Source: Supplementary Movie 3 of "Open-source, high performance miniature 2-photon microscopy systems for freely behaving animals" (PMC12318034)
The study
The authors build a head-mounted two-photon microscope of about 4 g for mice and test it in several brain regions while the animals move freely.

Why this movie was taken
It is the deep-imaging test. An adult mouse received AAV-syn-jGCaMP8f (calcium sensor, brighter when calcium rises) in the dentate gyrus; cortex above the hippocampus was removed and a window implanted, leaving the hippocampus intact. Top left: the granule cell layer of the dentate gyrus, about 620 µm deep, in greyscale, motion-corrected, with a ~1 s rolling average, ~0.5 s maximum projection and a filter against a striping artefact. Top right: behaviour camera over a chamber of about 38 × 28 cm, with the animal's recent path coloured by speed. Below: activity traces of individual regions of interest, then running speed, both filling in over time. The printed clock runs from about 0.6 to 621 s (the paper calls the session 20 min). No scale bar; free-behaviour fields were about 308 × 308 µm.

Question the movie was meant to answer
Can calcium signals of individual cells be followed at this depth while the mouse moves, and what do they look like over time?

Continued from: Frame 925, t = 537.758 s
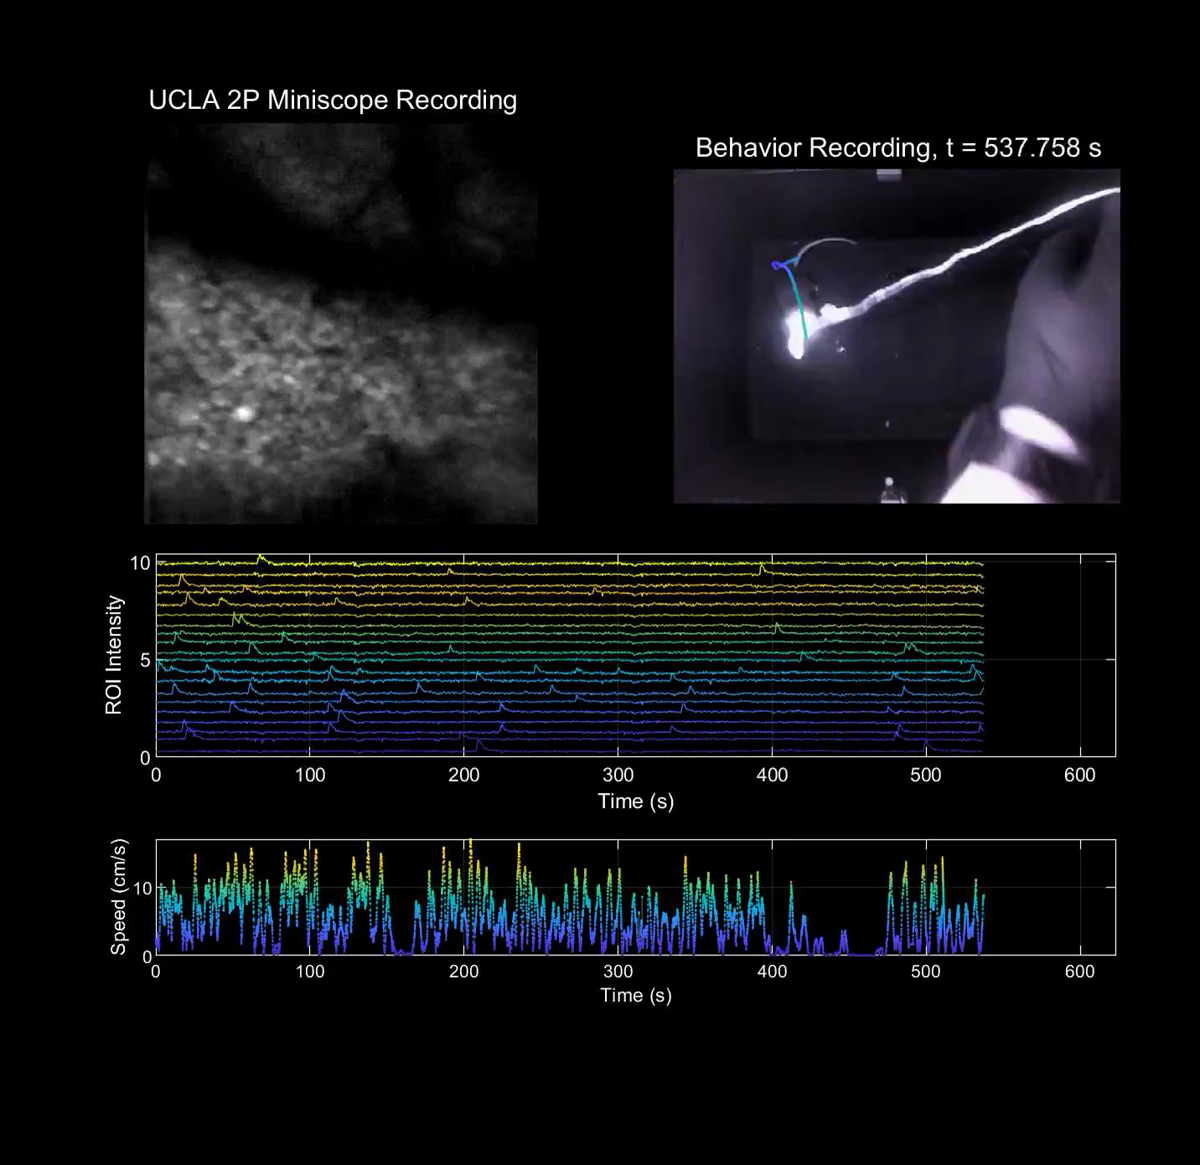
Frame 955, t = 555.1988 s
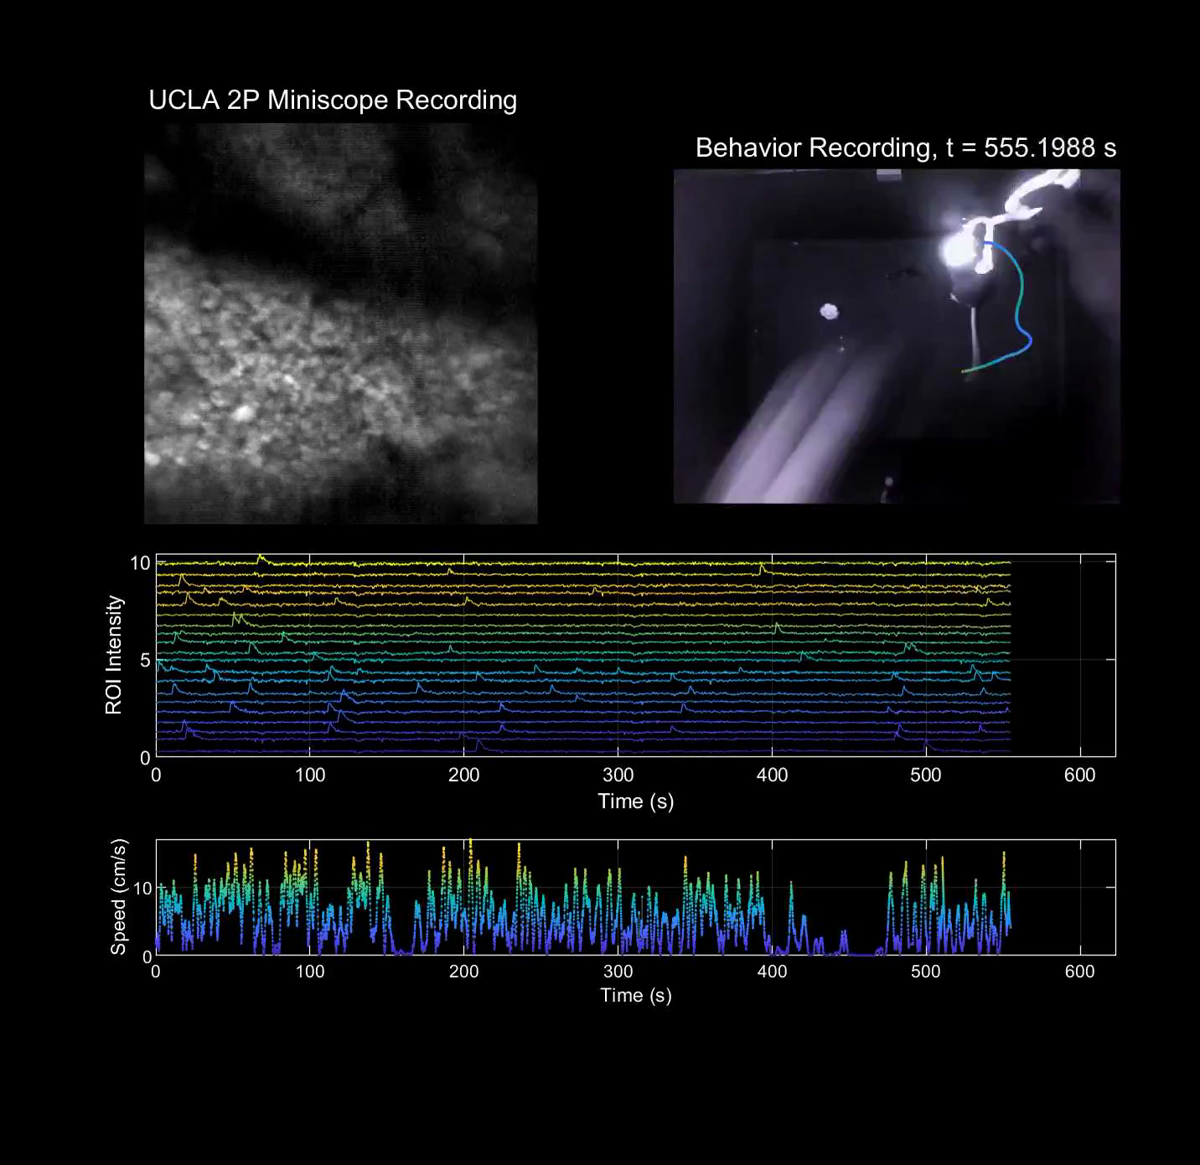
The small group runs its course, then the plotted cells stay mostly quiet through the fastest run since the last rest. The tentative mid-stack rise is now clear, peaking near 537 s. An upper-trace cell follows near 540 s as the mouse reaches and slows into a corner, and the mid-stack cell that fired near 533 s fires again near 543-544 s as the mouse heads back along the short wall. The upper cell was last clearly active near 202 s, so even more than five minutes of silence leaves it recruitable. It lies outside the granule cell band, in dimmer tissue across the dark strip, and is probably not a granule cell; its firing in the same episode suggests the drive extends beyond one layer. Successive firing from about 530 to 544 s supports slowly shared drive, with each cell probably crossing threshold on its own input.

The run across the middle, peaking near 15 cm/s around 550 s beside the experimenter's hand, brings at most a small, brief rise in one low trace near 553 s.

The layer has brightened back to its level before the dimming of 533-540 s. With mostly flat traces, this reflects recovery of focus, not mass firing.

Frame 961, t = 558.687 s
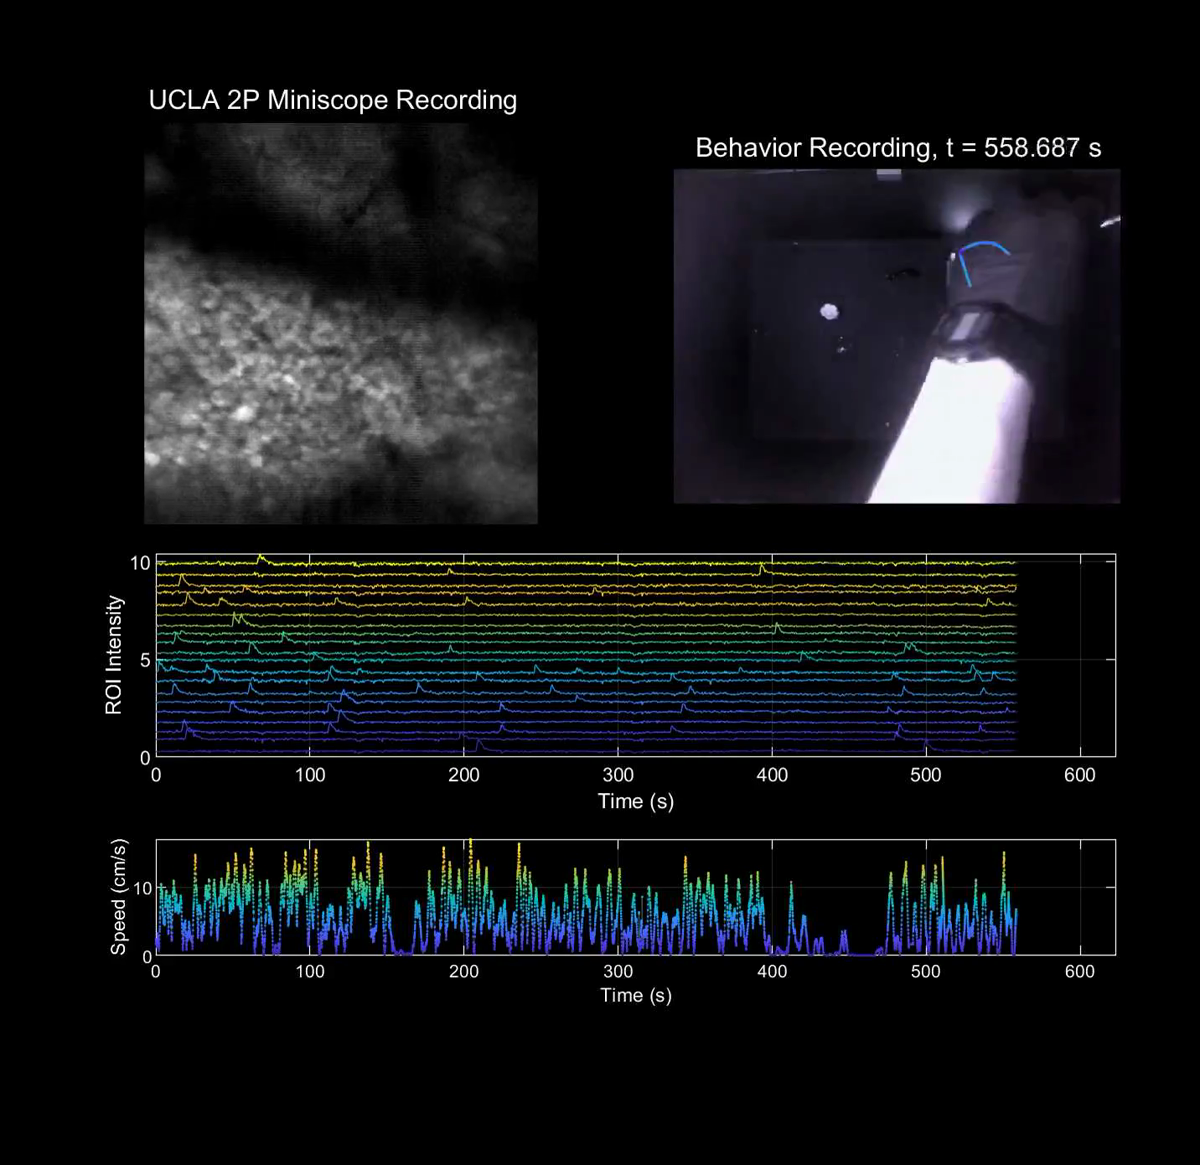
The granule cell layer stays nearly silent as the mouse halts and is handled again. The low trace that rose near 553 s has already fallen back, leaving only a small bump. That cell has fired several times before, and its soma brightened slightly relative to its surroundings, so a weak burst of few spikes is plausible. The bump is much smaller and shorter than most of its earlier transients, however, and it followed a fast run, so residual motion cannot be excluded.

The mouse slows from about 5 cm/s to nearly still beside the wall, then the experimenter's hand covers it and its tracked position shifts a few centimetres. One upper trace turns up just as the hand arrives. Its cell sits at the lower edge of the band and has fired before; the layer does not change brightness and the other traces do not move with it, so the start of a transient fits better than displacement of the tissue. No other cell clearly responds, as with the handling near 519 s, though a delayed response could still follow. The somata keep their arrangement and the standout cell stays bright, so the cells remain trackable.

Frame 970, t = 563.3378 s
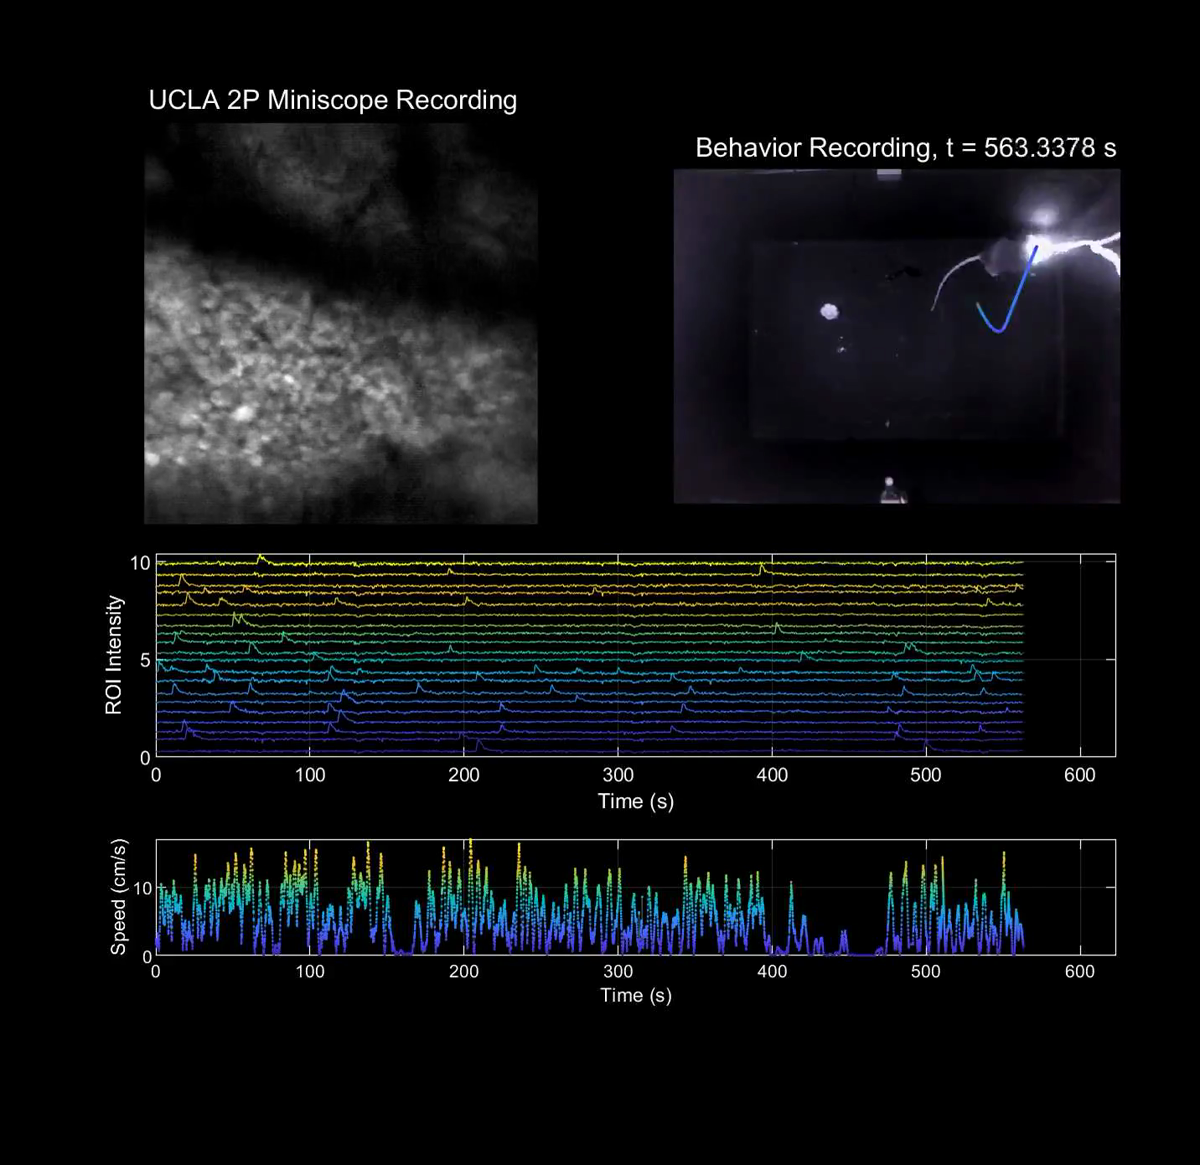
One granule-layer cell fires as the hand covers the mouse. The upper trace that turned up as the hand arrived peaks near 559-560 s and is now easing, and one soma at the lower edge of the band, below the standout cell, brightens at the same moment. The same soma brightened near 285 s, when this trace also rose, so trace and cell can be matched. The transient is at least as large as any this cell has given before, and slow calcium clearance after a burst explains its shape. A focus shift is unlikely, because neighbouring somata do not brighten with it.

No other plotted cell clearly responds, so handling still does not recruit the layer broadly. A single cell could have received a particular mix of touch, arousal and entorhinal input, or the coincidence may be chance.

The hand lifts away to leave the mouse beside the wall, facing the corner. Its tail had barely moved over the last second while the tracked point kept travelling, so the recorded speed under the hand is probably not true locomotion. The somata stay in register.

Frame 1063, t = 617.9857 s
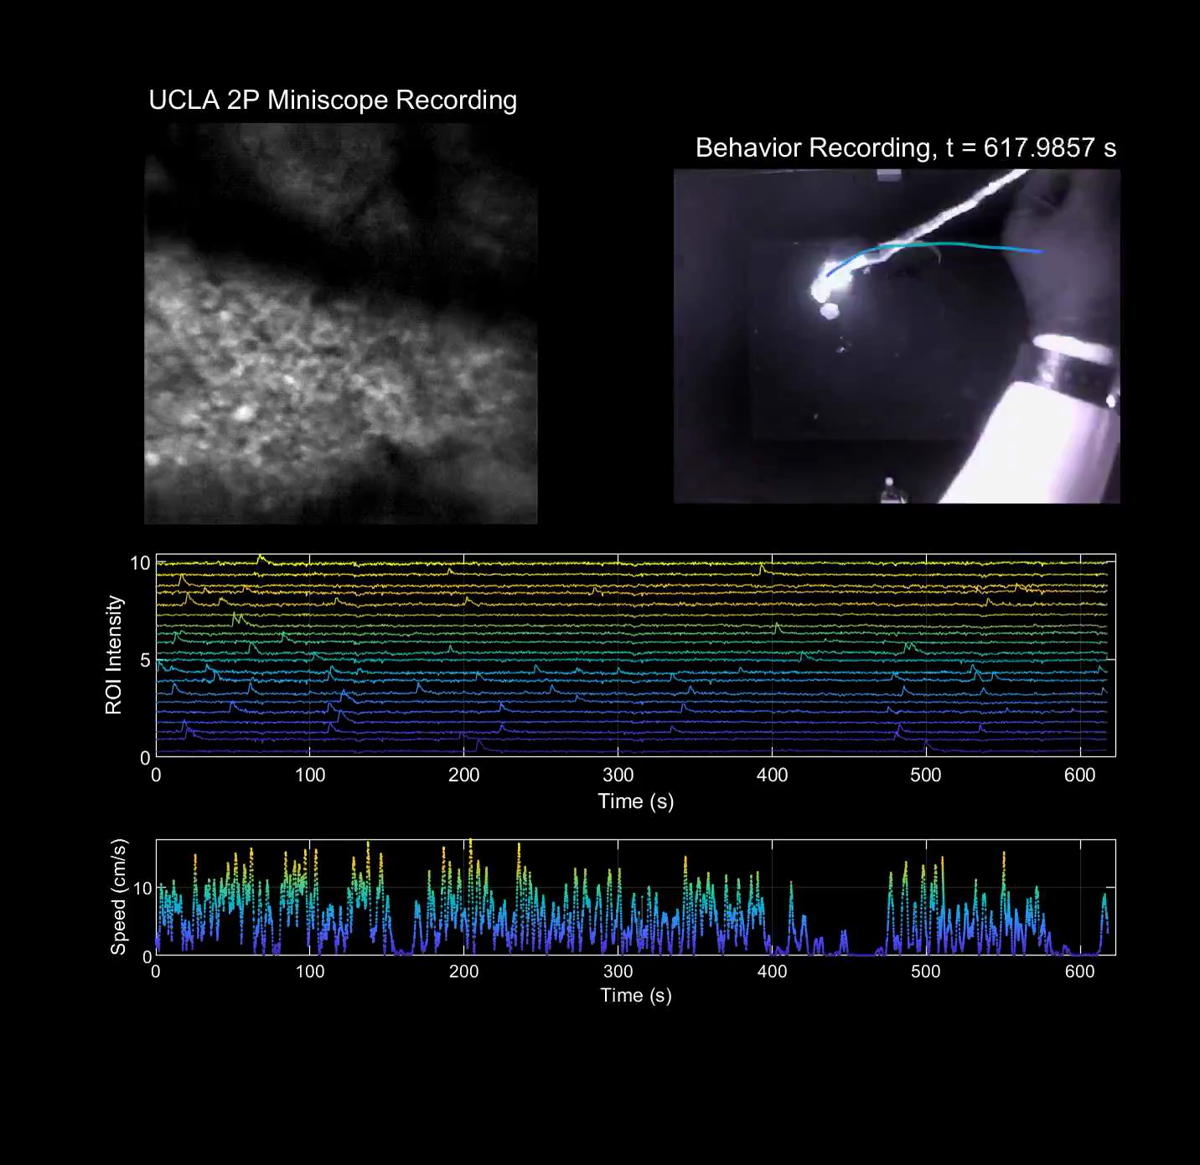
Two granule-layer cells fire as the mouse leaves a rest of about 30 s. A mid-stack cell, the one that fired near 380 and 530 s, rises near 612-613 s. A cell below it, last clearly active near 537 s, follows around 615 s as the mouse runs along the wall at up to about 9 cm/s, then turns inward. The first onset falls so close to the start of movement that averaging hides which came first. A third trace is just turning up at the very end.

This third rest-to-movement switch strengthens the view that state gates firing, probably through returning entorhinal drive or arousal. A hand is nearby, but the hand covering the still mouse near 591 s brought at most a tiny bump. Movement remains permissive only: from 564 to 580 s the mouse moved at up to about 10 cm/s without a clear new event.

The upper cell that fired under the hand near 559 s settled over roughly 10-15 s, longer than most events here; repeated spikes or slow calcium clearance could prolong it. The somata stay in register.

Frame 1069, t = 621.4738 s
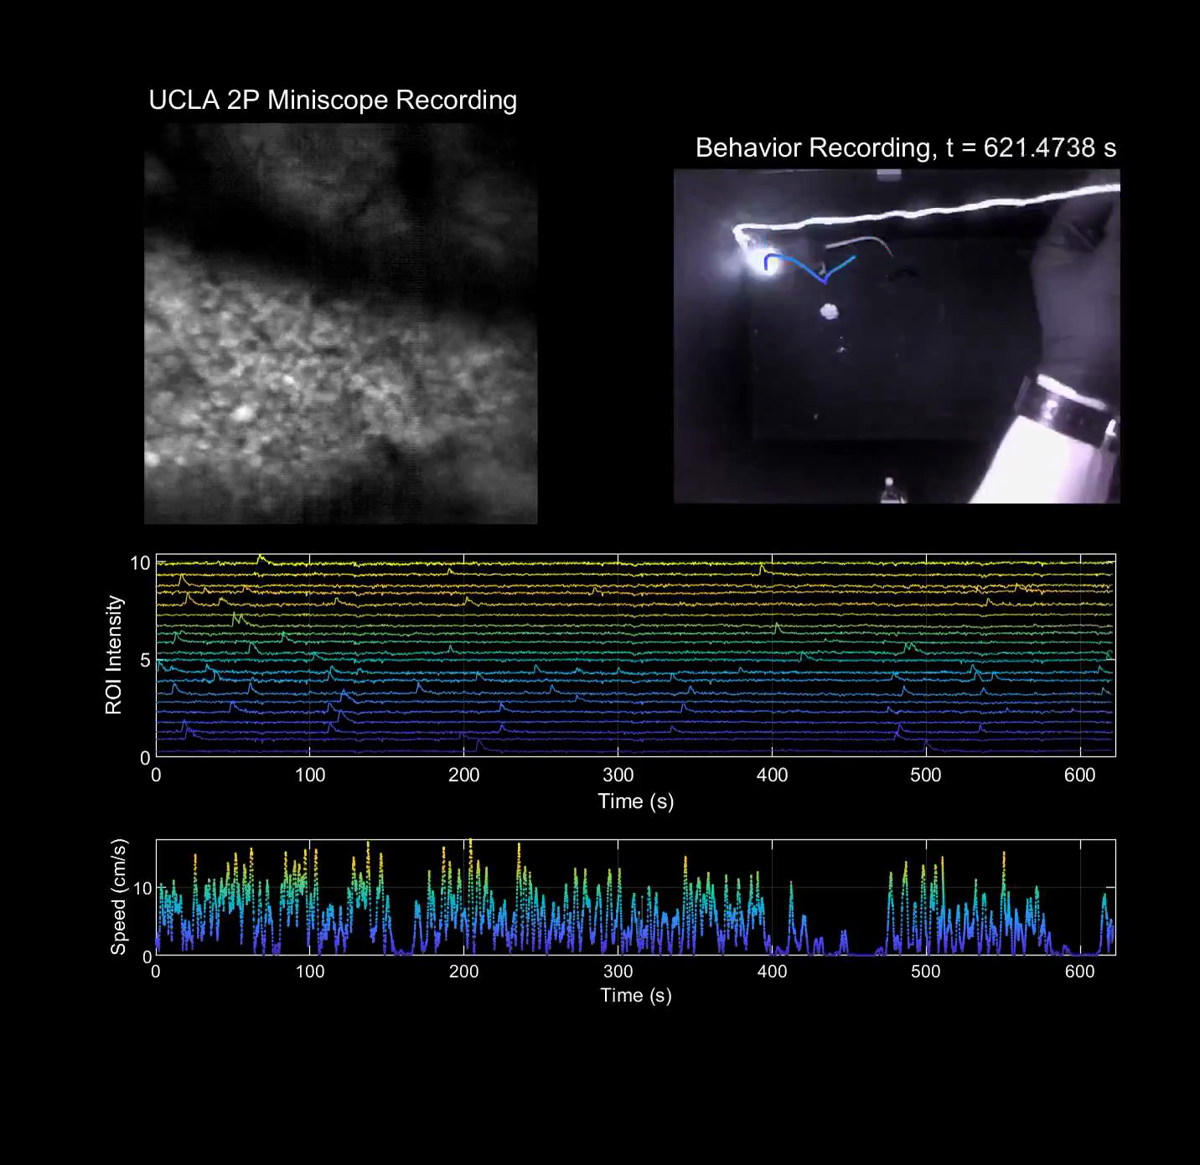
A third plotted granule-layer cell joins the restart, making another small staggered group rather than one synchronous burst. A trace near the middle of the stack, which fired near 103 and 420 s, rises near 617-618 s as the two that fired near 612-613 and 615 s decline. It is already falling at the end, so it is a brief transient, though its full decay is cut off.

The mouse has slowed beside a small pale object on the floor, then moves off at roughly 5 cm/s and turns near the wall. Object, place or heading input from entorhinal cortex could have driven the cell, but a single event cannot separate these from slowly returning arousal. The slowing again argues against speed as the direct drive.

The somata keep their arrangement to the end; the slight overall brightening and faint striping are probably imaging effects. Across the session, sparse, several-second events stayed resolvable in individual cells during movement, with state probably shaping when cells can fire and each cell's inputs which ones do.

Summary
The dentate gyrus is the hippocampus's input gate. From other work, entorhinal input excites its granule cells, while strong local inhibition keeps most of them silent. Here jGCaMP8f reported sparse firing: 20 plotted cells gave about 70 transients in 621 s. One gave none, most gave one to five, and three gave eight or more; most events rose steeply and decayed over several seconds. Cells often fired in loose groups, near 12-20, 112-122, 190-210, 475-490 and 530-544 s. Others returned after minutes of silence.

Firing was scarce when the mouse rested, near 153-167, 425-475 and 580-612 s, and resumed around renewed movement. Movement was not sufficient, since the plotted cells stayed quiet from about 302 to 333 s and from 500 to 528 s, nor strictly necessary, since one cell fired near 403 s with almost no running. Handling brought no broad response, although one cell fired as a hand covered the mouse near 559 s. Probably behavioural state shapes when cells can fire, while each cell's inputs determine which do; neither input nor inhibition was measured.

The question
The movie answers the tracking question well, but the wider question only partly. At 219, 507 and 621 s the granule-layer somata keep the arrangement seen at 0.58 s, and discrete transients stand out from flat baselines despite runs up to about 17 cm/s. Each of the 19 active traces matches one compact, soma-sized spot in the image. Eighteen lie in or at the edge of the granule band; one lies across the dark strip and is probably another neuron type. Near 131, 312 and 537 s the whole layer dims by about a fifth to a quarter without moving sideways, probably brief focus shifts, so very small events could be missed then.

The signals look sparse and last several seconds. The plotted cells are a subset: around twenty other small spots in the band also brighten, mostly once each. Image averaging hides fast timing. The movie therefore cannot exclude some signal mixing, give the population's active fraction or establish place or speed tuning.

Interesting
Plotted cells resumed firing around movement after three rests, near 170, 475 and 612 s, and only one event began in about 77 s of near-stillness, against about nine expected if timing were unrelated. Returning entorhinal drive or arousal could explain this, but head-fixed granule cells fire about as often at rest as when running (PMC7987346). I am moderately confident in the pattern here, not its cause. Repeated rest-run cycles with pupil tracking and entorhinal silencing would test it.

Three cells rose together near 113 s, then within about 8 s of one another near 335-342 and 475-482 s; two of them fired near 225 s and two near 532-535 s. This is more than expected if the cells fired independently, so they may share input, but common behaviour could align them. Confidence is moderate to low. Longer sessions with repeated paths would test it.

Firing was densest at the start: about 13 plotted events per minute in the first 2 min and about 5 per minute afterwards, with no matching loss of layer brightness. Growing familiarity is a possible cause, but the mouse also rested less and ran faster early on. Re-exposure to a new chamber would test this.

Many transients lasted about 5-8 s, longer than the sensor and averaging alone would suggest. Spike bursts or slow calcium clearance, perhaps from sensor buffering, could explain this. I am fairly sure of the duration and unsure of the cause. Unaveraged imaging with simultaneous electrical recording, compared across expression levels, would distinguish them.

